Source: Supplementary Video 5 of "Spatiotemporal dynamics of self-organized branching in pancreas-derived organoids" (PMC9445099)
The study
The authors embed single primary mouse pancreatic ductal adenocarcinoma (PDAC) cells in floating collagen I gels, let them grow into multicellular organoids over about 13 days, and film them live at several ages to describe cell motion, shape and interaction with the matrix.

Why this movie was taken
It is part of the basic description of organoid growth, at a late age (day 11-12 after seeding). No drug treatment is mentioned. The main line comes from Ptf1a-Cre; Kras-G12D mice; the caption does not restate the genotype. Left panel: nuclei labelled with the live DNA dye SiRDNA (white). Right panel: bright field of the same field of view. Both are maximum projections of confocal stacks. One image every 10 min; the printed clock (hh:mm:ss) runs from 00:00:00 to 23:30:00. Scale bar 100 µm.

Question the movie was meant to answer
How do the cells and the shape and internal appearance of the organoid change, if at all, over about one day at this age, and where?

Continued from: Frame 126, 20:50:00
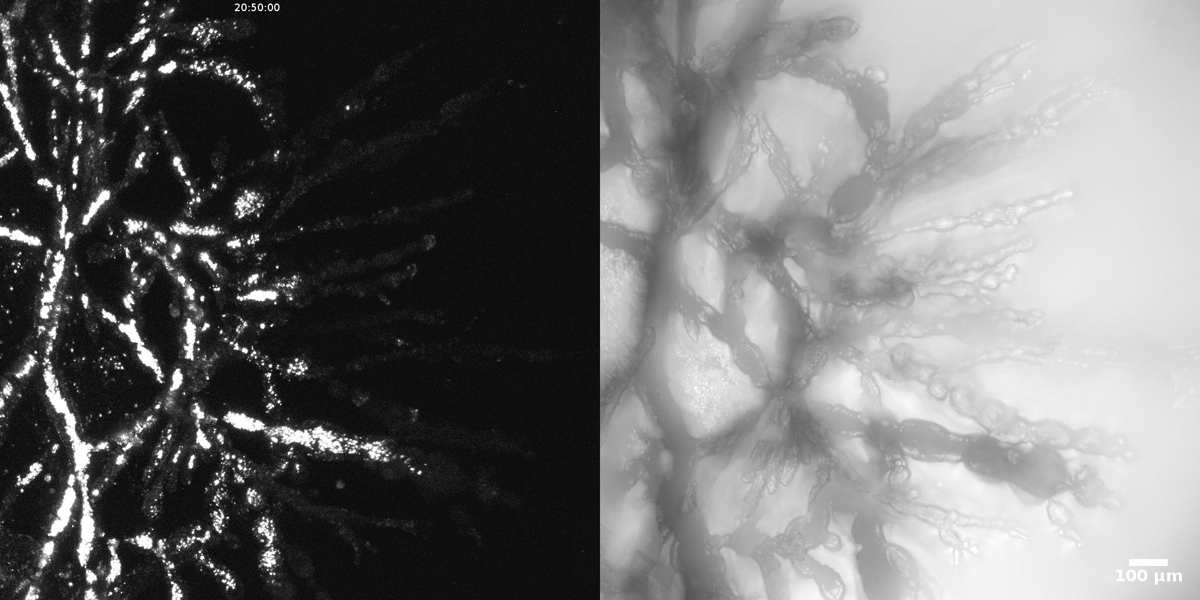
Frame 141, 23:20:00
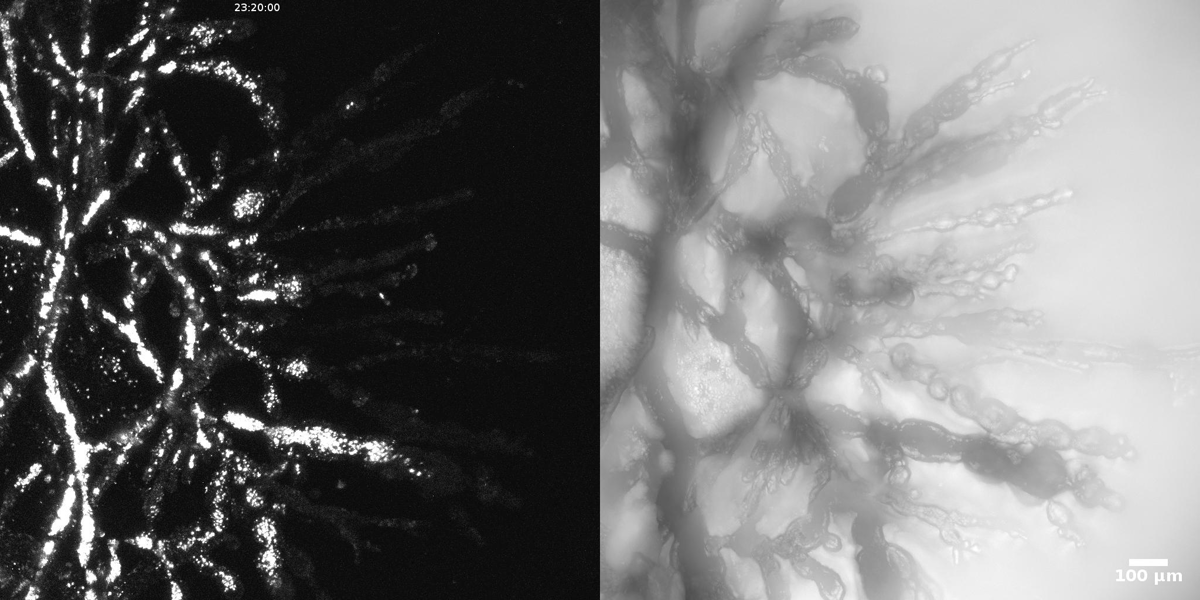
The organoid ends the day with its branch plan unchanged, while SiRDNA-bright material keeps building up inside particular segments. In the swollen branch, puncta pack more densely around the junction, but the front gains little further ground. The curved upper branch fills farther along its dark far swelling, and specks sharpen in a small bead below it, again without visible transport along the cords.

A new compact, slightly elongated spot emerges near the end of a slender outer branch by about 21:40. It brightens nearly in place for over 90 minutes, which fits DNA condensing in a dying cell better than mitosis, though trapped debris remains possible.

Over the day the organoid has grown outward very little: the best-followed tips have crept about 20-25 µm, and several have rounded from a taper into a bulb. Some segments have thickened modestly, the curved branch's far swelling from about 73 to 86 µm across. The largest change is internal. Proximal and middle segments have become darker and smoother, and puncta have filled their centres, which together point to dark lumens being prepared by central cell death. An open cavity is not resolved, so lumen formation is probable rather than shown.

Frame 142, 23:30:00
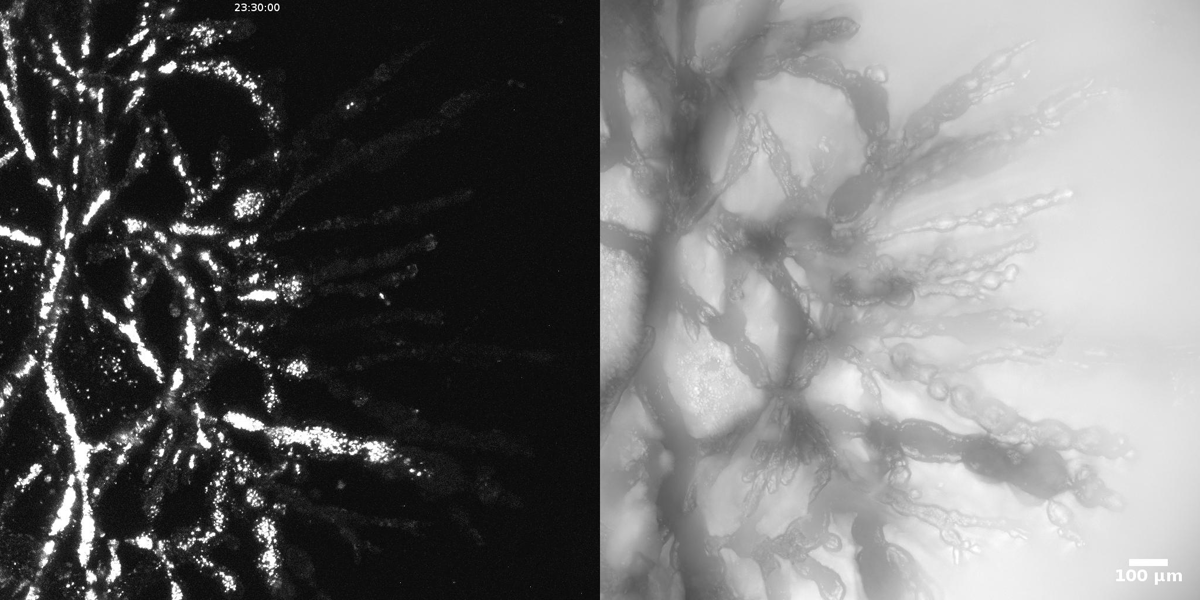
The organoid does not measurably change in these last 10 minutes, and the apparent loss of its longest thin branch is not a retraction. The outer part of that branch fades in bright field, yet its faint SiRDNA-labelled nuclei still trace the same path to nearly the same distance. A slender upper branch likewise loses contrast at its tip while its DNA signal stays, and a neighbouring beaded branch becomes sharper. Cells pulling back would shift their nuclei along the branch, so a small change in focus through the stack is the likelier cause.

SiRDNA clusters in the trunks, the stained front in the swollen branch and the compact spot near the slender branch end all keep their places. The spot's persistence is consistent with condensed DNA or trapped debris, but 10 minutes cannot separate these. The day therefore ends with the branching architecture held, and with its darkened segments carrying a bright central core, as expected of cords that are hollowing from the middle but not yet visibly open.

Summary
Pancreatic cancer cells have built a branched epithelial network in collagen, with thick trunks, nodes and beaded branches whose tips point into cell-free matrix. From 00:00 to 23:30 the network keeps its layout. Followed tips creep only about 20-25 µm, and several round into bulbs, while some segments thicken modestly. Other work finds that such organoids stop expanding after about day 10 (PMC12176653). The apparent upheaval at 07:20 reverses by 07:30, so it was probably a displacement.

The inside changes much more, in two linked ways. Middle branch segments turn darker and smoother in bright field, and SiRDNA-bright puncta then fill their centres, inside a rim of faintly stained cells. The oval bead at the root of the upper outer branches fills first, from the first hours; the curved upper branch, a short lower branch and the middle of the swollen branch follow mainly from 13:30 on. This pattern matches dark lumens, which other work shows are hollowed by death of a central cell population in these organoids (PMC11269295). Here no marker reports death, so that cause is probable rather than seen.

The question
The movie answers this largely. Overall shape is stable: trunks, nodes and branch layout match between 00:00 and 23:30, with little tip advance. Thickening is real but modest: the curved branch's far swelling widens from about 73 to 86 µm. Internal appearance clearly changes in proximal and middle segments. The curved upper, swollen and short lower branches lose roughly 10-18% of the light level of the nearby gel, while slender outer branches lose about 2%. SiRDNA puncta accumulate in the same segments (compare 07:10, 13:30, 18:20 and 23:30), and most slender branches stay faint. Individual movement, division and death are not resolved, and projected views cannot show whether a cavity is open.

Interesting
First, darkening precedes the puncta. The middle of the swollen branch and the far swelling of the curved branch darken for hours before puncta appear, and the outermost swelling darkens while its SiRDNA stays nearly flat. Central cells may detach or become crowded first and condense their DNA later; thicker tissue may also contribute. I am confident of the order, less of the cause. Optical sections with a caspase-3 reporter, actin and a polarity marker would test this.

Second, the puncta advance outward from the trunks, about 150 µm along the curved branch between 12:00 and 23:30, in jumps, and the dense front in the swollen branch pauses at a junction. In a younger organoid of the same study, SiRDNA brightens along whole cords out to their tips, so simple dye uptake does not predict a bright central core that spares the outer branches. Hypoxia or nutrient limits in thick cords, dye efflux and local signalling could all set the order. SiRDNA itself can damage DNA (PMC5962532), so unlabelled controls matter, along with a membrane-impermeant DNA dye and a hypoxia probe.

Third, scattered SiRDNA spots in the gel enclosed by the trunks rise from about 6 to 27, where bright field looks granular. They could be shed debris or single cells at another depth. The increase is clear, their identity is not. Depth-resolved imaging with a membrane marker would tell.

